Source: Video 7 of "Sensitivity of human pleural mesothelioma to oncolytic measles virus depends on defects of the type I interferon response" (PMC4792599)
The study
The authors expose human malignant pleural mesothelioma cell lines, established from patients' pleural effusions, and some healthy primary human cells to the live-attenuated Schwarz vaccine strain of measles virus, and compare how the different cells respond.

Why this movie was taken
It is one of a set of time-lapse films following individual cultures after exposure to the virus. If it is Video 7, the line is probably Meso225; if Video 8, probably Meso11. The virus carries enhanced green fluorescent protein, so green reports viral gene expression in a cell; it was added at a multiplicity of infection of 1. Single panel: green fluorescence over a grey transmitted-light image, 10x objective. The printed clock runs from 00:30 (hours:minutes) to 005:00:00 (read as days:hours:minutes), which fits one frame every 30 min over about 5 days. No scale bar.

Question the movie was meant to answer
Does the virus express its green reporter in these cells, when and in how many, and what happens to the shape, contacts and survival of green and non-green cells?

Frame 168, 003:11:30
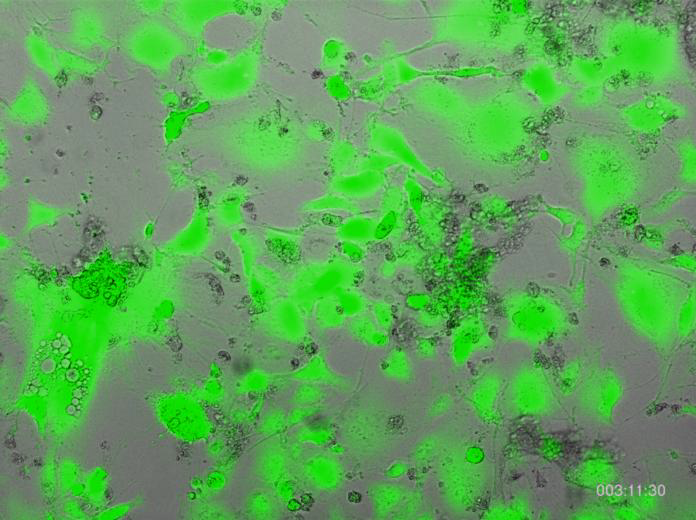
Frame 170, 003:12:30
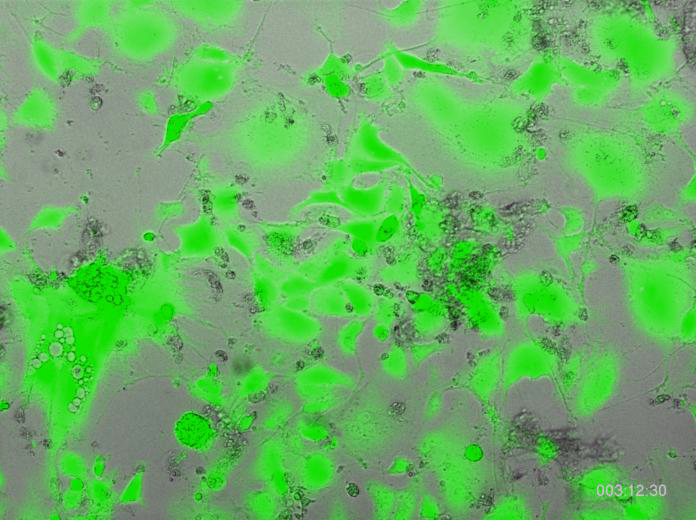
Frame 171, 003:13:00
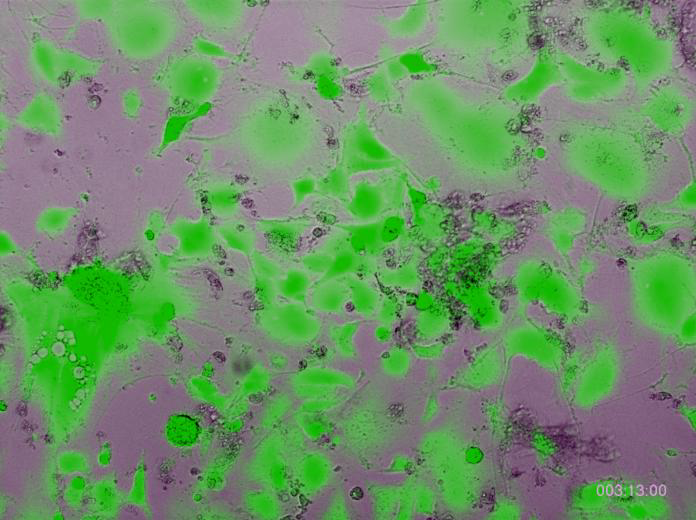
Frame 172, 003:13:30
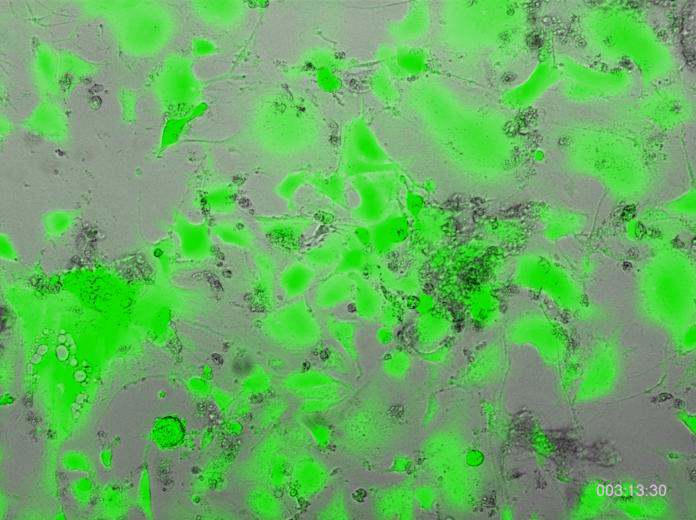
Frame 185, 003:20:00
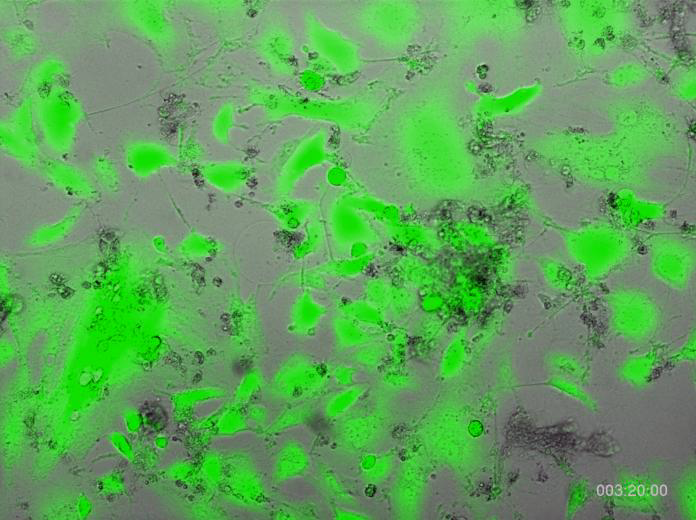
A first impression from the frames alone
Vacuoles appear with collapse and disappear as the syncytium re-spreads. Round GFP-free compartments line a closing gap from 79:30, sit in the contracted body at 83:30-85:00, are few by 92:00 and gone around 98:30, while the body broadens again. GFP is retained throughout, so they do not mark lysis. The notes read them as trapped medium. Another possibility is that they are reversible stores of membrane and fluid taken in during contraction and returned to the surface during re-spreading. That could explain why this syncytium, unlike most, recovered from a first collapse. The link is a correlation in one body.

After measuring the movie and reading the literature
Torn infected giant cell gains, then loses, bubbles
After a measles-infected giant fused cell tore back from its neighbours, about twenty clear bubbles appeared along the torn edge and were gone about 16 hours later while the cell stayed green, but whether they held trapped fluid or helped the cell recover is untested.

Two limits come first. No test of mechanism can be run on these films: there is no dye, membrane marker, z-stack or inhibitor, and collapses were found by eye. Part of the source paper (Figures 2-7 and supplement page 1 as an image) was not opened before the calls ran out.

The observation is real. Around 78 hours a large green syncytium at lower left pulls back and leaves a concave edge. Clear, dark-rimmed compartments line that edge; at frame 162 a strand bridges the largest gap, and by 164 the gap is partitioned into rounded spaces. Twenty-one were outlined at 81.5 h, 17 at 84.5 h, 5 at 91.5 h and none at 97.5 h, while the body stayed green and later broadened. True lysis here turns a green mass dark within about an hour.

Enclosure of medium is my favoured reading, at about 60%. In 3 of 3 giant-syncytium episodes found, in two cultures, vacuoles appeared near a retracting or closing gap. But bridging was seen in only 1 of 3; in s009 the vacuoles sit back from the gap edge; round cells in s010 have vacuoles with no gap; and green inside the largest vacuole does not separate it from a through-hole until frame 184. What fills the vacuoles and which membrane bounds them are inferred.

Does losing them help the syncytium recover? This is untested, and the counts are mixed. Four of 4 followed collapses without evident gap vacuoles went dark, whereas 2 of 3 vacuolated bodies spread again or stayed spread for hours, which favours the reader. Yet clearance with re-spreading occurred in 1 of 3. In s009 the vacuoles cleared and the body still contracted to a thread. The upper-right body was spread with its vacuoles still inside, and all 3 finally collapsed. The lower-left body also joined an upper mass that flattened without such vacuoles at compaction. Membrane arithmetic does not decide: the lost vacuole surface equals 17-37% of the new surface counted from the area minimum (frames 168-170), but 71-82% counted from frame 164. Partial tearing could produce both vacuoles and survival, but that too is inference.

The nearest opened paper shows giant vacuoles that form on detachment, aid survival and disappear on re-adhesion in drug-treated epithelial cells. What remains new is the setting, a measles syncytium near a torn edge, with the whole sequence in one body.

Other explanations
1. Reversible membrane store that aids re-spreading (about 15% as a real contributor to recovery). For: 2 of 3 vacuolated bodies spread again or stayed spread for hours (lower left; upper right at 76-82), while 4 of 4 collapses I followed without evident gap vacuoles went dark (centre 88-107; lower right 137-149; lower-left ball 168-181; second body in s009, 174-188). Severity was not matched. Against: all 3 vacuolated bodies finally collapsed; s009 cleared its vacuoles and contracted to a thread by 166; the upper right spread with its vacuoles still present; the upper dense mass at left compacted and flattened with no such vacuoles at compaction, though a few small clear ones show by 184 and it had joined the lower body. 
The membrane budget is inconclusive. Vacuole surface lost, as spheres, over new surface on two faces to frame 184: from frame 168, 17-31%; from 170, 18-37%; from 164, 71-82% (thresholds 60-100). 40% of vacuole surface was lost by frame 168, before most re-spreading, but the body was not clearly shrinking then at threshold 100. 
2. Macropinocytosis or osmotic/lysosomal vacuoles not caused by the gap (about 20%): not excluded, especially for small bubbles and s010. 
3. Through-holes: possible for the largest spaces up to 178; unlikely at 184 when green covers them. 
4. Lysis or imaging artefact for frames 160-198: rejected.

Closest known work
PMC11542918 (opened in passages) is nearest: detached, latrunculin-treated MCF-10A cells form giant vacuoles by a macropinocytosis-like process that promotes survival; on re-adhesion these break up and are eliminated as cells spread. Same: large vacuoles tied to lost adhesion, gone on re-spreading. Different: single uninfected cells, drug-treated and suspended, with uptake and survival tested. Left as new: the setting only, a measles syncytium with vacuoles near a torn edge, full sequence in 1 body. 
Abstracts only, not opened: PMC4490354 (membrane stored and released during shape change), PMC9944300 (giant vacuoles as inverse blebs), PMC11599563 (hypotonic vacuoles), PMC6931088 and PMC6070779 (fusogenic oncolytic virus reviews).

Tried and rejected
Automatic vacuole segmentation missed plainly visible bubbles, so its counts were dropped for hand outlines. A first body-area box included a neighbouring ball and was replaced. My earlier use of the membrane budget as evidence against the store was withdrawn: it depends on starting frame and threshold (17% to 82%). My earlier statement that the largest vacuole is as empty as open space was also withdrawn: 43-65 against 4-16. Pixel size is not given, so sizes stay in pixels.

